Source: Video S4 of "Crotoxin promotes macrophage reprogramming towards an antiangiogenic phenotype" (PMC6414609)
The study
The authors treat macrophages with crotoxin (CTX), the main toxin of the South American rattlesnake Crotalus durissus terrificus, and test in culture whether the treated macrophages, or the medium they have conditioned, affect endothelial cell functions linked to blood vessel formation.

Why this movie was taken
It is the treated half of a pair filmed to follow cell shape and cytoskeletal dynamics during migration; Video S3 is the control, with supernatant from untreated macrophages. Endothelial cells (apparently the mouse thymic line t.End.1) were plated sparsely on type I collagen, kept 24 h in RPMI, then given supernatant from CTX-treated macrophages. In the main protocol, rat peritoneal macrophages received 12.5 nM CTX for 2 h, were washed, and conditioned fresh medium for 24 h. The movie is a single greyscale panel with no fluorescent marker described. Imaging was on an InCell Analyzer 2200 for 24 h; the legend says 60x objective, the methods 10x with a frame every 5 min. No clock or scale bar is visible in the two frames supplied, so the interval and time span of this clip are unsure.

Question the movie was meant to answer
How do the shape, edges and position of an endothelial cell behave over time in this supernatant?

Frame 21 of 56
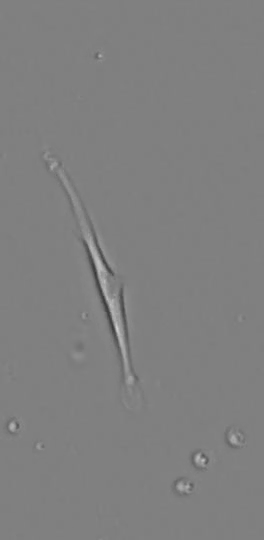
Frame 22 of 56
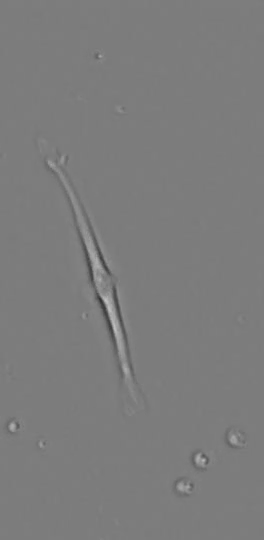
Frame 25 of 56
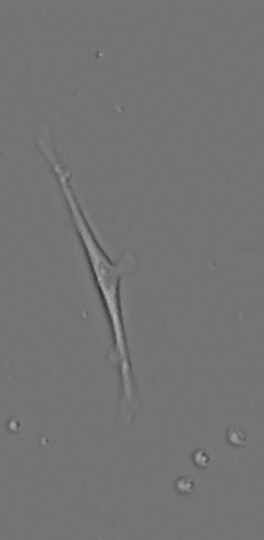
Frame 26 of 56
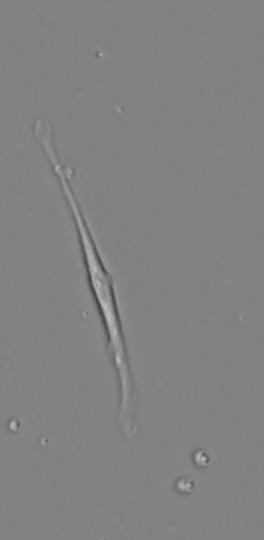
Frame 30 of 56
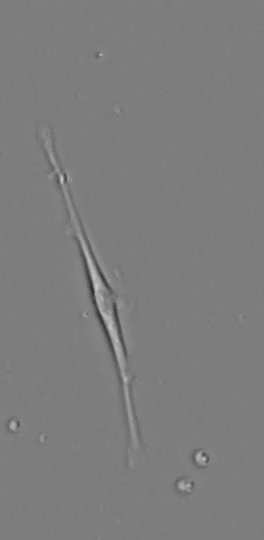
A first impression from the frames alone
The cell lengthens by adding thin segments beyond two persistent nodes, while the span between the nodes stays almost constant. Frames: each arm carries a persistent landmark, the knob on the far arm and the bright spot or neck on the rebuilt arm. Each lies close to where that arm's tip was around frames 17-21. By eye on the contact sheets, the knob-to-node distance changes by only a few percent from about frame 22 to 31, while thin segments lengthen beyond both nodes and account for most of the added length. Established knowledge: growing neurites lengthen mainly at the tip, whereas a cell pulled between two grips stretches along its shaft. Inference: in this phase the cell elongates by tip addition, leaving consolidated shafts behind. Passive stretching or failed tail release alone does not explain that. The notes treat the knob and the neck separately and do not compare them.

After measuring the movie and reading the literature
Cell arms extend past debris stuck to them
In one long thin endothelial cell, the ends moved outward past two marks that are probably stuck debris, while the stretch of cell between the marks did not lengthen for about eleven frames.

The decisive test, markers inside the shaft, cannot be run on this unlabelled film of one cell. What can be measured is how far the tips move past two marks on its arms.

From frame 21 to 32 the cell lengthens from 289 to 380 px, yet the span between knob and node goes from 239 to 217 px; even stretching would make it about 314. With 4 px seed error the span is flat from frame 24 and the lower arm keeps growing at about 5 px per frame, but the far arm's growth after frame 24 cannot be told from zero. Its gain falls mostly before frame 25. Shaft width does not fall and fixed debris is steady. The first reader's observation therefore holds, with 'both arms' true over the whole interval rather than throughout it.

The marks are probably debris rather than parts of the cell. A particle that lay still until frame 19 leaves its place as the lower fan arrives, a bright body then sits in the fan, and the node appears 20-30 px further in. The knob arrives in one frame as two beads. A later bead is also passed by a tip. Tips moved beyond three of three such marks. Capture is less secure: of three resting particles that I judged to be met by a tip, two left their place and one, at (99,54), stayed put; two other particles vanished with no tip on them.

Tip advance is seen; addition of new shaft at the tip is inferred. Beads on a surface can slide, and after frame 32 the span shrinks to 175 px by frame 40 while the knob moves toward the nucleus. Stretch masked by slip is less likely but open. The reader's premise that neurites grow mainly at the tip is incomplete, since distal axons also move forward in bulk.

The control cell is compact and never forms two long arms, so the pattern is found in 0 of 3 other films and is not testable there. Long thin cells also appear in the control panel of Fig. 1B. No link to crotoxin follows. The passages read, Figs 1 and 2 and the supplement do not measure arm segments.

Rearward carriage of edge-bound particles is known and tip growth against a stationary shaft is a classical model. What remains is a small, unlabelled example in one endothelial cell, of low to modest interest.

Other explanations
1. Shaft stretch hidden by inward slip of surface beads, about 17%. For: knob moves inward after f32, so slip is possible. Against: no thinning of the shaft (weak test, since cytoplasm can refill it), and slip would have to match stretch on two arms.
2. Nodes are the cell's own structures (old adhesions, necks, ruffles), with tip advance still true, about 15%. For: blebs beside both nodes, the node sits at a thick-thin step, and debris can vanish unaided. Against: no node before particle contact; knob arrives as refractile beads.
3. Uniform passive pull between two grips: rejected for f21-32 by 314 predicted against 217 px, unless rival 1 holds.
4. Failed tail release alone: unlikely, because both tips move outward against fixed debris in f21-32.
5. Drift, splice or focus artefact: about 2%.

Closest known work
Nearest opened: PMC3823856, which sets out the classical stationary-shaft, tip-growth model against stretch growth, with beads, branch points and docked mitochondria as markers. Same: markers on the shaft used to separate tip growth from stretch. Differs: neurons, internal markers, many cells; it finds forward movement and stretch.
PMC5544698 (opened): bulk forward movement in distal axons, which weakens the first reader's premise. It cites Bray 1970, probably the closest precedent by memory; not opened.
PMC5299216 (opened): beads at the edge of 3T3 fibroblasts are carried rearward with actin; covers capture and carriage.
PMC2518865 (opened): virus particles carried to the cell body along actin-rich protrusions.
PMC8371242 (opened): direct crotoxin on t.End.1 lowers velocity and lamellipodia.
PMC7407199 (abstract only): elongated fibroblasts without WAVE complex.
Left as new: only one unlabelled endothelial cell showing this for about 11 frames.

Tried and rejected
Automatic variance mask: same rise in length (305 to 401 px) but it merges with debris, so only a check. Seed jitter: conclusion holds for span and lower arm; far arm fails from f24. Shaft width as a stretch test: no thinning, weak evidence. Debris census as a test of capture: mixed, with one non-capture and two losses without contact. Fork as independent marker: ambiguous because forks can zip. Control S3: shape unsuitable. Micrometres and hours: not attempted, as objective and interval conflict in the source.

